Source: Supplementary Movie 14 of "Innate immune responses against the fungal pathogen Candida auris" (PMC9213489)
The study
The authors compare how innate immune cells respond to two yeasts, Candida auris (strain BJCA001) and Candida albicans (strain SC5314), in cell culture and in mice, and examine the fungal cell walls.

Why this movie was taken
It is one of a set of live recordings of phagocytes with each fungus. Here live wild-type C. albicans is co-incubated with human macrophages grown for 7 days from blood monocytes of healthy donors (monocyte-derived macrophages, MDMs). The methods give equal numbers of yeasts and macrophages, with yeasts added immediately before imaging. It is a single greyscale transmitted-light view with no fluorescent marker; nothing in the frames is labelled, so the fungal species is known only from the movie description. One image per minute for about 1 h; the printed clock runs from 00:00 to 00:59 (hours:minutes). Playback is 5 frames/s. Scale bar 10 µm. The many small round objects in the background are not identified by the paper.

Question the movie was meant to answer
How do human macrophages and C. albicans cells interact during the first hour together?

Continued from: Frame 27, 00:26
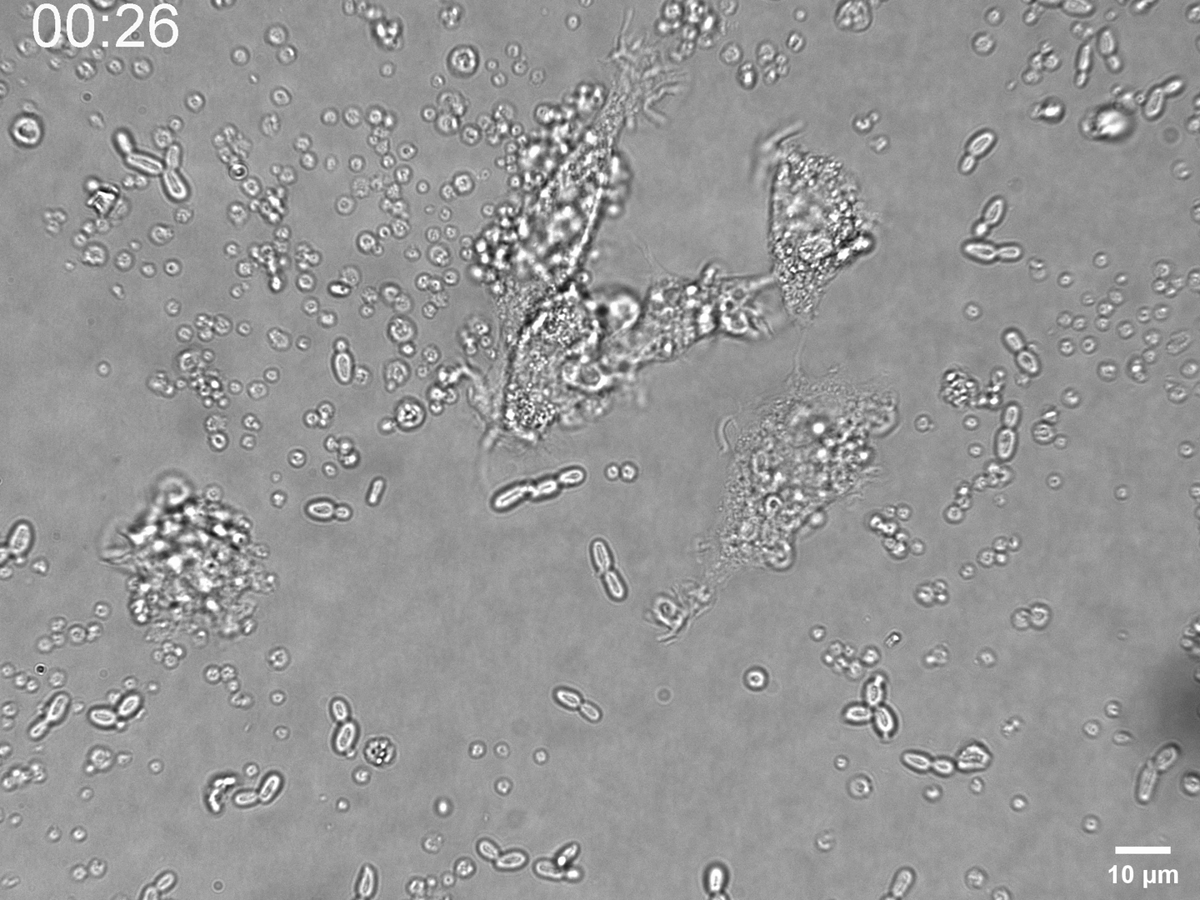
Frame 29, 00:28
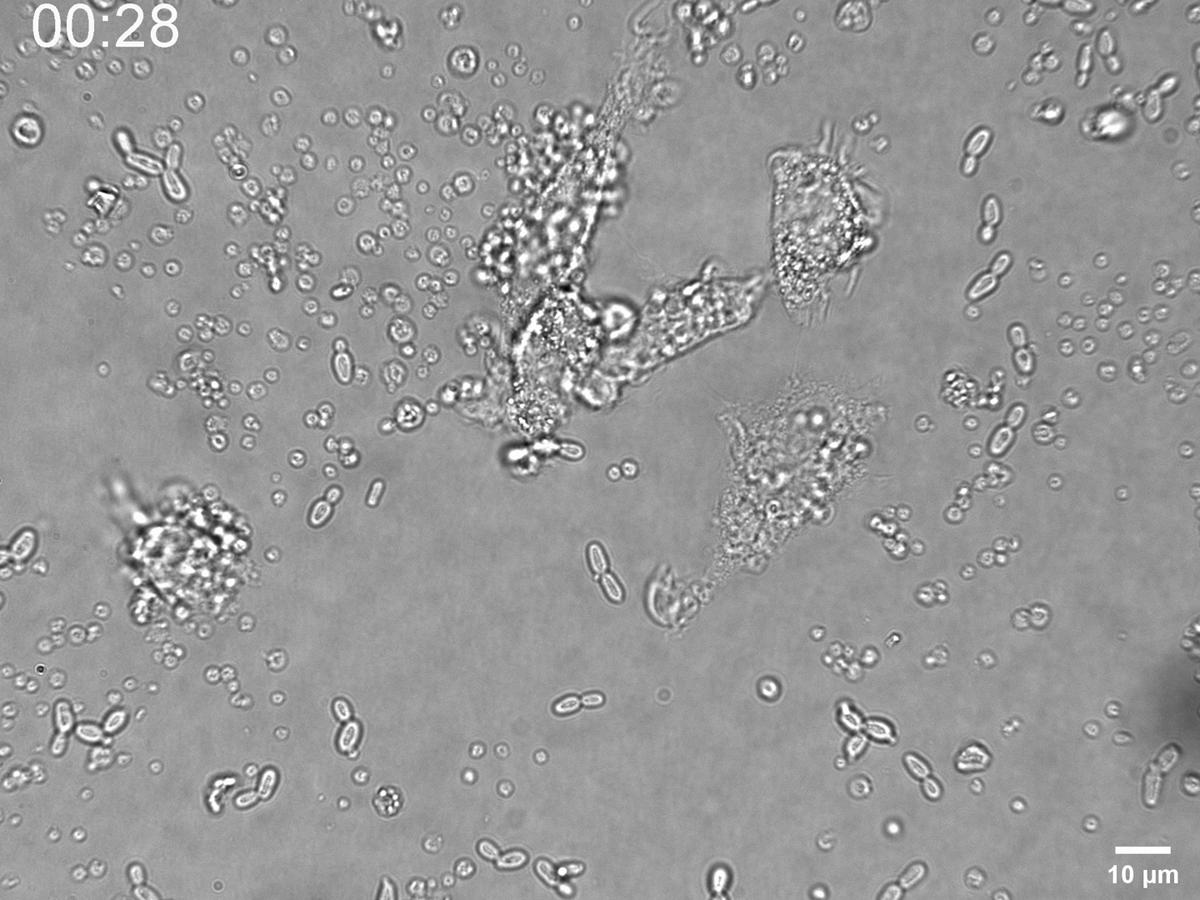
The central group has finally caught the three-cell chain, which had lain free beside it since the start. A slender process from the group's base reaches the chain at 00:27, and the chain brightens and loses focus toward one end. By 00:28 the chain has moved about 6 µm to lie against the base, one end strongly out of focus and probably tilted upward. Two small round bodies beside it barely move, so this is better explained by active pulling than by drift. The process probably bound the fungal wall, then retracted through actin and myosin activity. The chain's length therefore did not prevent capture, though it may still slow engulfment; no enclosing cup is visible.

The ring I noted in this group changes into a flattened fold and then a rounded one, favouring a membrane ruffle over a vacuole. The linked macrophage still holds its bright body while spikes extend around it. No hypha is evident.

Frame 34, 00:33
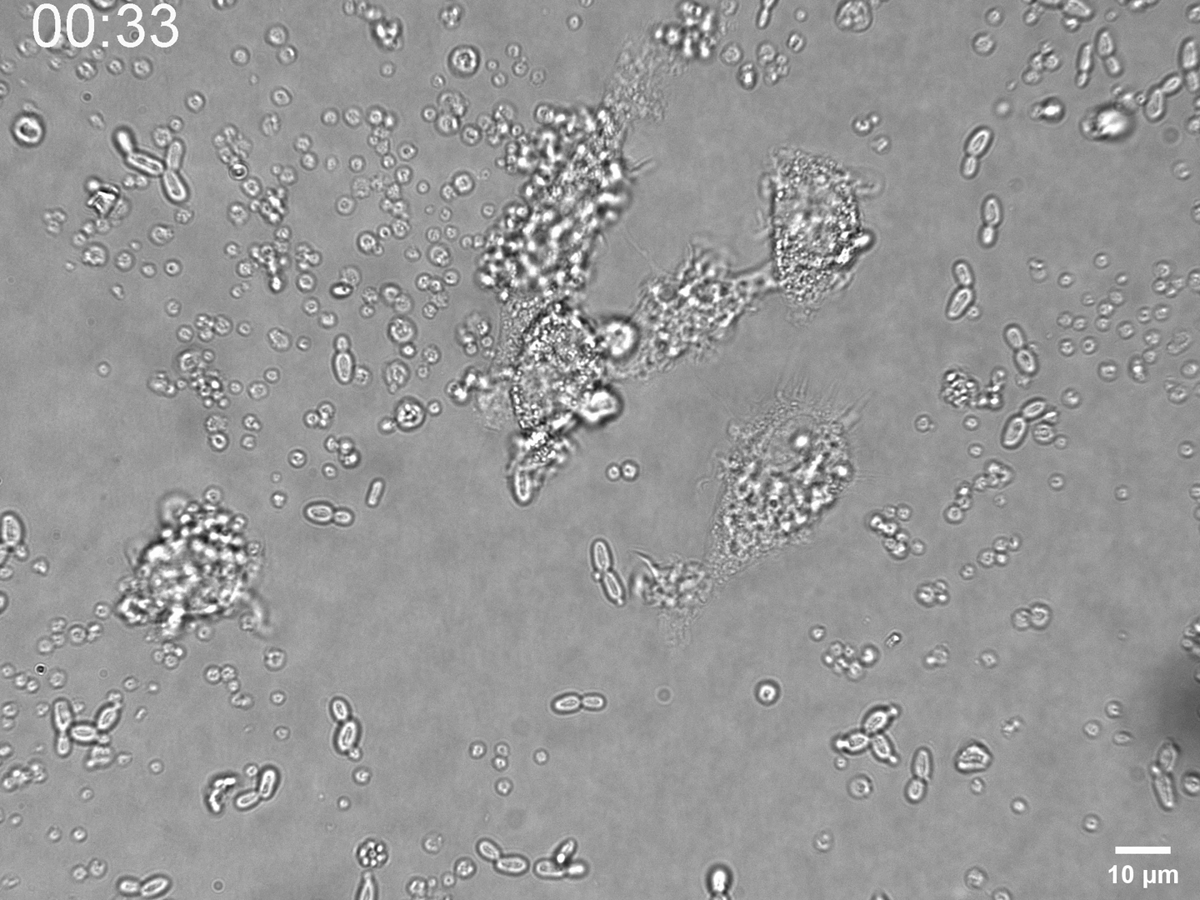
The central group is now swallowing the three-cell chain from one end, so capture has progressed to engulfment. At 00:29 the chain lies straight along the cell's base; by 00:30 it has swung nearly end-on, one end held at the base and the other pointing outward, while thin folds rise beside it. Over the next three minutes these folds thicken along the chain until only the outermost yeast has a clear outline at 00:33. An actin-driven cup is probably advancing as receptors bind successive stretches of fungal wall. Swinging end-on may have helped, since wrapping from a tip needs a narrower cup. Closure is not shown.

The linked macrophage still carries its bright body on its flank, about 20 minutes after contact, so capture and uptake remain separable. The arm between it and the central group draws into a compact, spiky mass with a thinner bridge.

The spread macrophage's curled tip becomes a spiky tuft within a few micrometres of a free yeast pair, without clear contact. No clear hypha is present.

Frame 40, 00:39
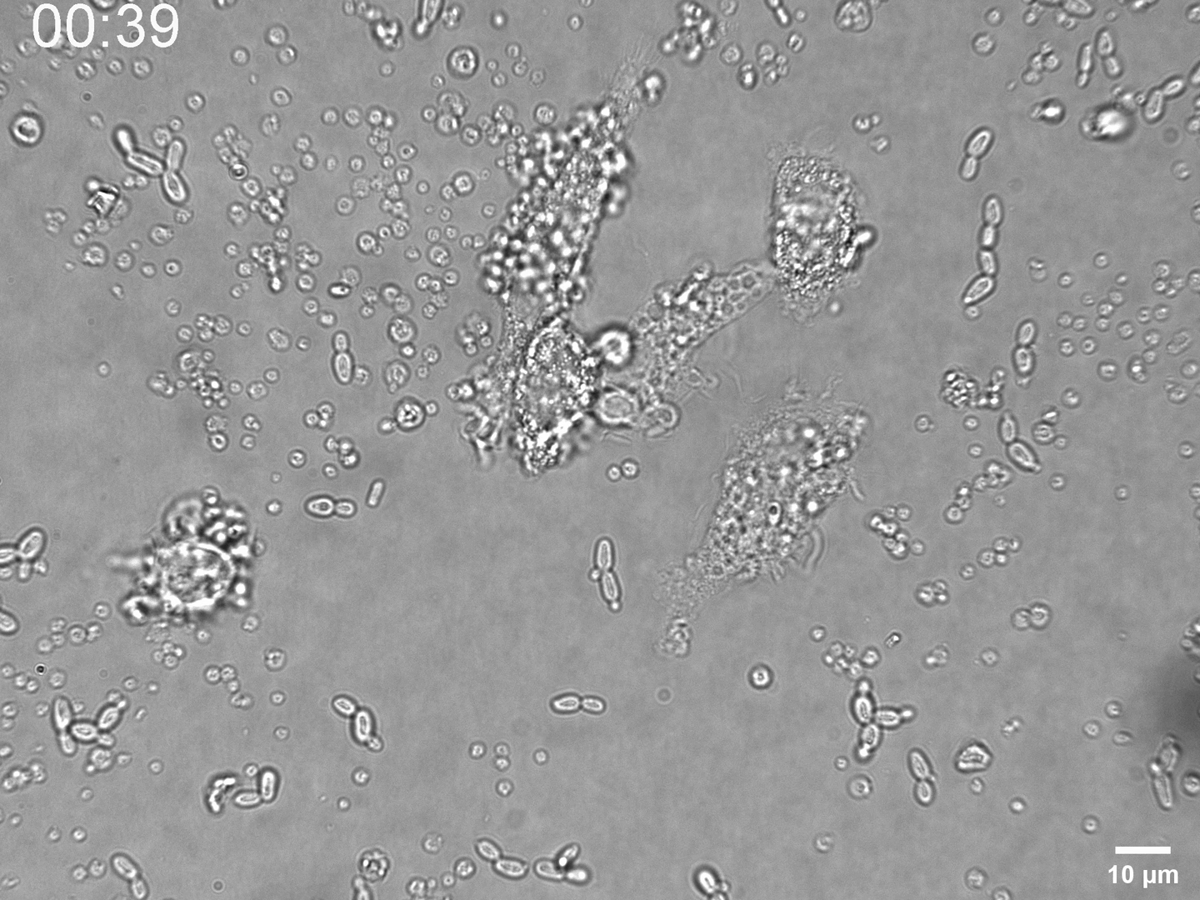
The central group has finished covering the three-cell chain, so the end-on engulfment probably ran to completion in about ten minutes. The outermost yeast keeps a clear outline at 00:34, shrinks to a bright tip by 00:36, and is no longer distinct by 00:38-00:39. The group's base draws back about 5 µm over this period, suggesting that the cup has closed and actomyosin is pulling the cargo inward, though a sealed phagosome is not resolved.

The compact macrophage has rounded into a sharp-edged body, leaving a clump of small round bodies bunched on one side. This confirms that much of its earlier brightness was attached material and not vesicles. The arm toward the linked macrophage flattens into a broad band packed with clear, round vesicles about 3 µm wide; curled folds beside it make macropinocytosis plausible, but their contents are unknown. The linked macrophage still holds its yeast pair with the outer lobe exposed.

The spread macrophage swings its tip away from the free yeast pair, which stays put and now bears rounded knobs at its neck and far end, probably buds; early germ tubes cannot be excluded elsewhere. Two free pairs drift into an end-to-end row, which is contact rather than growth.

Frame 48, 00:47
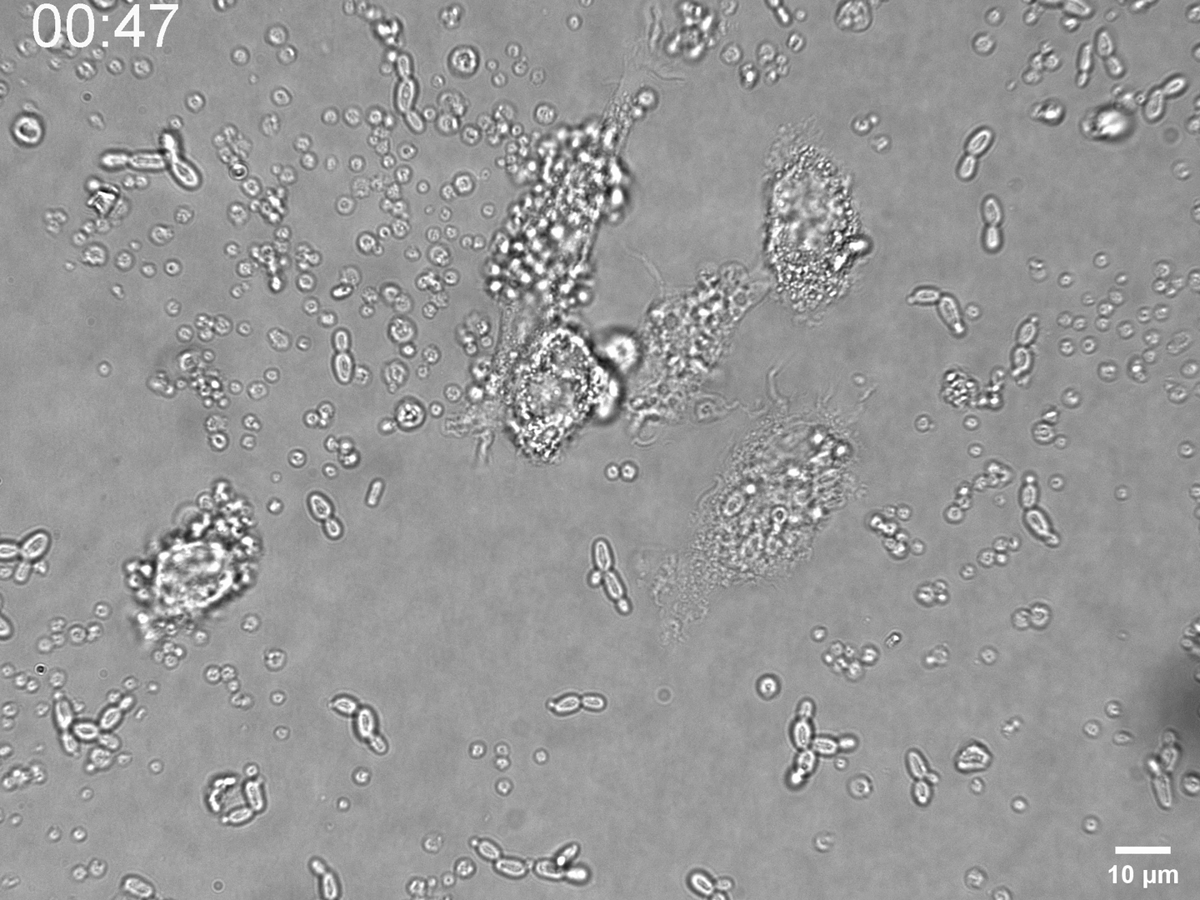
The spread macrophage flattens by 00:47, revealing several smooth, dark-rimmed ovals in its thinner body. Some approach yeast size, and one lies where the oval left by the wrapped budded yeast could be picked up again and again since 00:14, so that capture very probably ended in uptake. The others fit the remaining captures, although vacuoles could look similar.

Thin strands also reach across the gap between macrophages. From about 00:42 a straight, double-edged strand rises from the spread cell toward the linked one, and a wavy one joins the spread cell to the arm. By 00:47 the straight strand has shrunk to a short hook, as a retracting filopodium would.

The linked macrophage throws out a large loop that is gone by 00:46. Ruffles partly overlie its held yeast at 00:43-00:45, yet by 00:47 the outer lobe projects cleanly again, more than 30 minutes after contact, which looks like another failed closure. The arm stays packed with clear vesicles. One rounded fold beside the central group's base flattens.

Free yeasts are growing: small projections lengthen by roughly 1-2 µm into rounded knobs, so budding is likely; no long hypha is evident. The end-to-end row of two pairs separates by 00:42, supporting mere contact.

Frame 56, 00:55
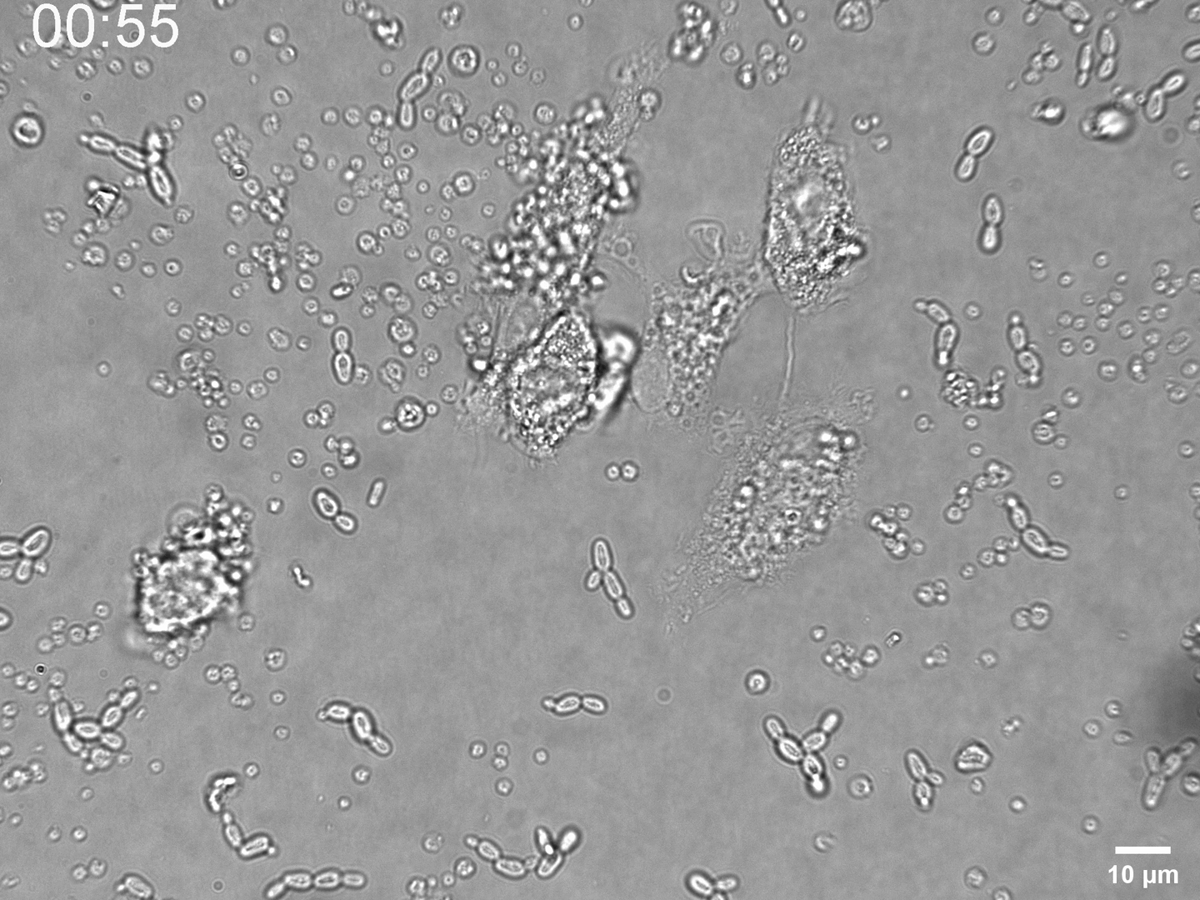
The linked and spread macrophages are joined again by a thin strand. The linked cell narrows and extends a pointed process at its far end from 00:50, and from 00:51-00:52 a faint line crosses the gap where the earlier strand had retracted, becoming a straight thread about 15 µm long by 00:55. It could be an actin-rich filopodium or a tunnelling nanotube-like bridge. Continuity between the cells is not shown. The pair on the linked cell's flank keeps one lobe projecting; this outer part now looks notched, as if budding, while the inner lobe lies within the dark margin. About 40 minutes after contact it is at most half engulfed.

The arm pulls away from the central group and shows a pale, smooth oval at that end, probably a nucleus, so it is likely a macrophage in its own right. Probing continues: the central group's ruffle appears at 00:51-00:52 and collapses, as do the compact macrophage's brief points. Some ovals in the spread macrophage stay visible until about 00:54, then blur as it thickens.

Uncaptured yeasts keep budding. A side projection on the free chain nearest the spread cell enlarges into a rounded bud, favouring budding over germ tubes there; no long hypha is evident.

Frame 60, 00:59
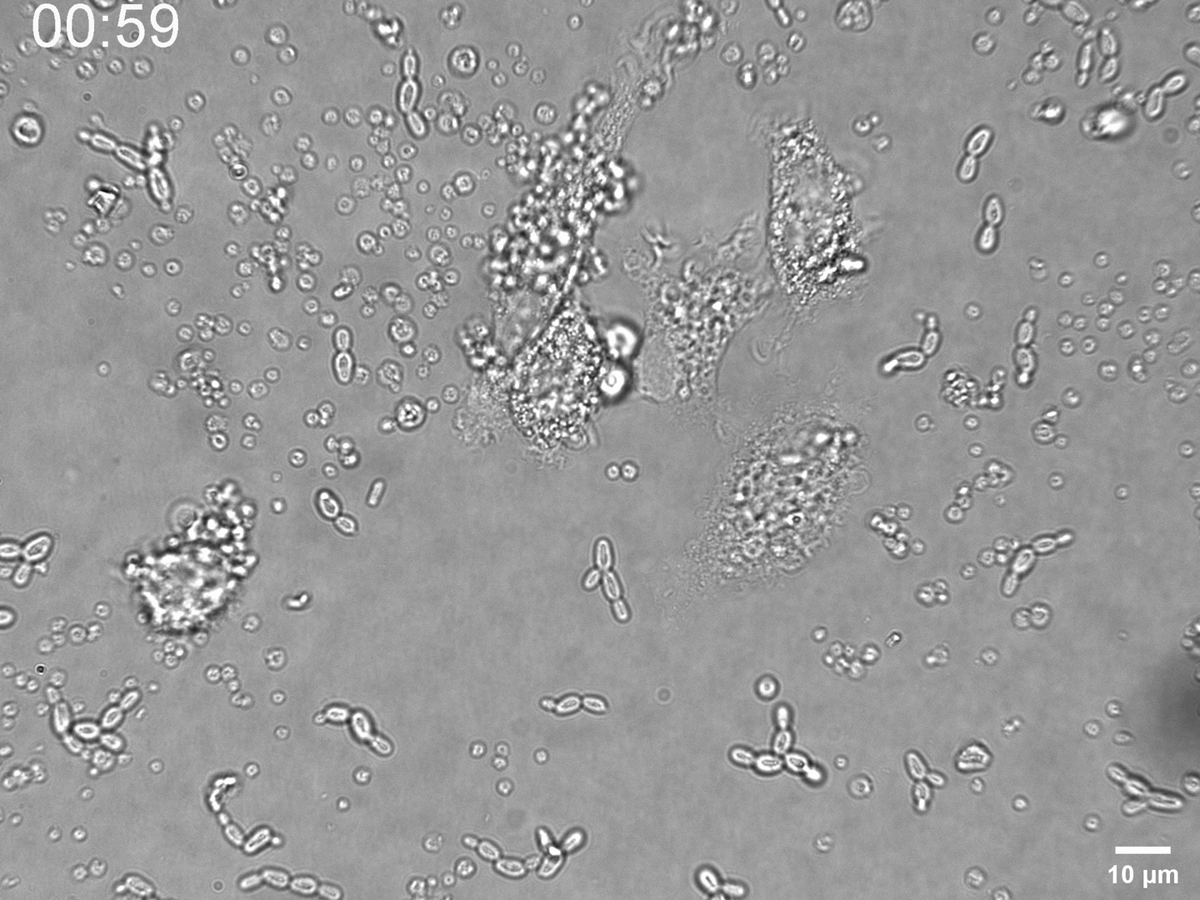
The thread between the linked and spread macrophages proves temporary: it thins from 00:57 and is no longer visible by 00:59, leaving a small curled fold under the linked cell. That favours a short-lived filopodium or retraction fibre over a stable nanotube, though it may have left focus. At 00:56 the linked macrophage also extends a process about 8-10 µm long to, or nearly to, a free budded yeast chain, then withdraws it within a minute. The chain shifts about 5 µm closer in that minute but swings free; other free yeasts turn too, so drift could explain its movement.

The yeast on this cell's flank still projects as a notched rod, its partner lying in the dark margin, so complete engulfment has failed for about 45 minutes. The central group stretches its upper process and develops a long, taut edge, suggesting actomyosin tension, while the spread macrophage withdraws its tapered fringe.

After an hour, capture is selective and incomplete. The free yeasts have only budded, forming branched chains without a germ tube. That is unexpected for wild-type C. albicans, which readily filaments; C. auris grows as yeast or pseudohyphae (PMC6384714), so the species given for this movie deserves checking.

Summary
Human macrophages probe their surroundings with actin-driven ruffles and spikes, bind yeasts that settle or drift against them, and then engulf some of them. Ruffling began by 00:01, often with no yeast involved, while passively moving yeasts set up most early contacts. The spread macrophage was the most active: it covered a pair on its flank at 00:03-00:09, enfolded another at one end at 00:08-00:12, wrapped a budded yeast at 00:10-00:14 and took in one more at its tip by 00:21-00:23. Smooth ovals later seen inside it fit these captures. The linked macrophage caught a pair at 00:13-00:15 but never fully enclosed it. The central group touched or nearly touched a three-cell chain at 00:14 and 00:19-00:20 without holding it, then pulled it in at 00:27-00:28; the chain swung end-on by 00:30 and was covered by 00:38-00:39. Lectin receptors for wall mannan and β-glucan probably drive binding, as known from other work, but none is labelled here. Uncaptured yeasts kept budding into branched chains.

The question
The movie answers it partly. Human macrophages and these yeasts interact by chance contact, tethering, occasional active pulling and selective engulfment. The best evidence is the chain, free at 00:22, caught at 00:28 and covered by 00:39, and the pocket at 00:10-00:12 that left a smooth oval inside the cell. The linked macrophage's pair, on its flank from 00:15 to 00:59, shows that contact need not lead to full uptake. Free yeasts at 00:59 show incomplete containment. Transmitted light cannot prove sealed phagosomes, killing or receptor use, and about half a dozen macrophages give no reliable rates. The fungal identity is also in doubt (below), so a comparison between species should wait for that check.

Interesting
First, the yeasts only budded for an hour. In the companion macrophage movies described as C. auris (11 and 13), germ tubes are present by 00:59, whereas those described as C. albicans (12 and 14) show budding chains. The Caco-2 movies show the reverse, with C. albicans forming filaments within about an hour. The macrophage labels may be exchanged; I am confident of the shapes, not the cause. Original file records or species typing would settle it.

Second, the linked macrophage held a pair for about 45 minutes, raising folds at 00:17-00:18 and 00:43-00:45 that did not close. Human macrophages average about 7 minutes for wild-type C. albicans (PMC3305454). The inner yeast may be covered and the cup stalled at the neck, as described for Dictyostelium on budded yeast (PMC3022777); this is a guess. Inside-outside staining with actin imaging would test it.

Third, the three-cell chain swung end-on before being covered. In other work end-on contact favoured engulfment of filaments over side-on contact (PMC3305454). The reorientation is clear; active steering is a guess from one event. Imaging many chains in three dimensions, with and without myosin inhibition, would test it.

